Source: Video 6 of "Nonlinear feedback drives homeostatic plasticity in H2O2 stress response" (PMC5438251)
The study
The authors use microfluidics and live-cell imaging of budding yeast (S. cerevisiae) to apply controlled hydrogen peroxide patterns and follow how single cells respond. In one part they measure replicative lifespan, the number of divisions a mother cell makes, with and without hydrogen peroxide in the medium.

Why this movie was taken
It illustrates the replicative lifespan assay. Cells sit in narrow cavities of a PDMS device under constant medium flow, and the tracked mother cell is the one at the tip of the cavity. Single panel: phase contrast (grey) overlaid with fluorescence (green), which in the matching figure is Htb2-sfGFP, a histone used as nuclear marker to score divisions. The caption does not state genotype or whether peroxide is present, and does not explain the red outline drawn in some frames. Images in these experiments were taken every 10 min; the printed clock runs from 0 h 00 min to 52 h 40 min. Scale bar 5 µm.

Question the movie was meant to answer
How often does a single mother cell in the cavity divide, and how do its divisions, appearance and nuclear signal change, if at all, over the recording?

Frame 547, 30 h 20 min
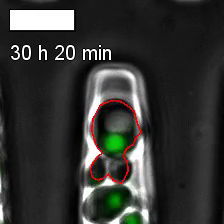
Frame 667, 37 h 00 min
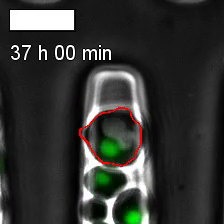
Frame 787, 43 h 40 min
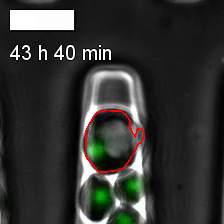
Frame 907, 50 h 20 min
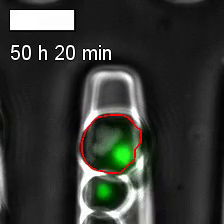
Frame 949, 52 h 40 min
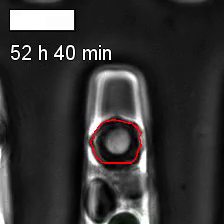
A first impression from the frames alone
Unequal anaphase is followed by nuclear swelling and a histone surge one cycle before death. Seen: in earlier cycles the mother's Htb2 signal falls to about half at anaphase. At 49 h it falls only about a quarter, her nucleus is about twice the daughter's area, and the signal then climbs until by 51 h 10 min it is the brightest and largest of the movie. Known: nuclear histone surges and asymmetric retention of rDNA circles are described in ageing mothers. Inference: the weak drop precedes the surge, so unequal segregation may be its first step rather than its consequence. The order fits retained DNA, a missegregated chromosome, or excess histone synthesis, and the marker cannot separate these. One cell only.

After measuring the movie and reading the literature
Old yeast nucleus swells and brightens before death
In the last cell cycle of one old yeast mother the nuclear histone signal more than doubles, a late-life change already described; the uneven division just before it is real, but similar milder ones occurred earlier without a comparable surge, so it is not shown to be the trigger.

What could not be tested comes first: the movie is a single-plane, display-scaled overlay of one mother, with no DNA, rDNA or chromosome label. Cause and mechanism are therefore untested.

What is seen: she divides every 70-140 minutes, and her nuclear histone signal rises and falls with each division. The last cycle lasts about 170 minutes; the nucleus doubles in area and its signal reaches 97k, against 16-43k at the peaks of 31 earlier cycles. Neighbouring nuclei rise by only about a third. The surge is real, and saturation makes it an underestimate.

The anaphase at 49 h is unequal in projection: the mother has 1.6 to 2.5 times the daughter's signal. The 'weak drop' that drew attention is less secure. Her signal continues to fall to 0.61 over half an hour, and the two nuclei together first carry 1.36 times what one had, so the earlier value was probably clipped by the bright wall, or signal was still rising.

I measured 33 of her anaphases. In the first frame after separation the ratio lies between 0.64 and 1.33 in all 24 before 39 h, and reaches 1.5 or more in 6 of 9 later. The 49 h value is the highest of all, which favours the first reader. But four earlier skewed splits led to no comparable surge (0 of 4), and the extra signal left in the mother, 5-14k, is small beside a 50k excess. Other results also count against a neat trend: four-frame medians are high at 11, 12 and 29 h, and the correlation with time is not significant without the last two anaphases (p=0.09). The cut at 39 h was made after seeing the data.

In the final division, seen in one frame, the daughter carries 36k, against 7-18k in 32 earlier daughters. Retention in the mother alone does not predict this. Excess histone, extra DNA in both nuclei or leaking circles could. Both nuclei lose signal ten minutes later.

The source uses the histone to count divisions, yet Figure 7B shows one further mother with a large bright nucleus before death. The nearest opened paper, from the same laboratory, reports a sharp nuclear histone burst after senescence entry. Published missegregation in old mothers mostly goes to the daughter. What is left as new is small: mother-biased splits before the burst, in one cell.

Verdict: surge real and known; unequal split real in projection; its role as first step not supported.

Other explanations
1. The unequal anaphase at 49 h starts the surge: about 15%. For: strongest first-frame ratio of 33, highest following trough, direct order. Against: 0 of 4 earlier skewed splits led to a surge; trough too small; pre-anaphase signal not conserved.
2. rDNA circles retained in the mother as a contributor: about 30% (overlaps the best account). For: circles accumulate and are retained in mothers. Against as sole cause: the last daughter also carries about twice the usual signal, in one frame.
3. Excess histone synthesis or failed degradation as contributor: about 35%. For: high signal in both last nuclei; the mother's background green rises from about 4 to 9-13. Against: the haze may be glow.
4. Extra whole-genome DNA shared by both nuclei as contributor: about 15%. No DNA label.
5. Surge as focus or display artefact: about 3%; neighbours rise by about a third only. Clipping as a contributor to the weak drop at 49 h: about 60%.
6. Mother/daughter ratio from focus and nuclear size rather than content: about 30%. For: isolated high medians at 11, 12 and 29 h; one plane. Against: 0 of 24 against 6 of 9 first-frame ratios.

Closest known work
Nearest opened: PMC9444243 (DetecDiv). Same: reports 'the sharp burst in nuclear fluorescence that follows the Senescence Entry Point' with a histone marker over many lifespans (Figure 5G-H, citing Morlot et al. 2019; text and legend read, plot not seen). Left over: uneven mother/daughter histone splits before the burst and a doubled signal in the last daughter, neither mentioned in the passages read.
PMC6850777 (opened): Htb2 missegregation rises near death, but mostly INTO the daughter; here the bias is to the mother.
PMC12574999 (opened): 11% of old-mother anaphases missegregate a labelled chromosome, 82% of these to the bud; notes circles retained in mothers.
PMC10464983 (opened): nuclear and nucleolar growth after senescence entry; disputes circles as cause.
PMC12955095 (opened): nuclear size increases in ageing.
Morlot et al. 2019: not found in the searches, not opened; known only as cited.

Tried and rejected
Mother trace alone as evidence of segregation: signal not conserved at 49 h. Global brightness change: neighbours rise by only about a third. Figure 7B as the same cell: rejected. My first statement of a gradual trend rested on 14 late anaphases (Spearman 0.67); measuring 33 weakened it (0.40; 0.31, p=0.09 without the last two), so 'gradual' is dropped. The event finder missed 39.0 and 41.8 h; added by eye. 49 h area ratio as unlike any earlier one: areas near 2 occur at 31.8, 36.7, 46.2 and 47.3 h, but the median area ratio at 49 h, 2.40, is still the highest of 33. Correcting the display curve or measuring in z: impossible from this overlay.

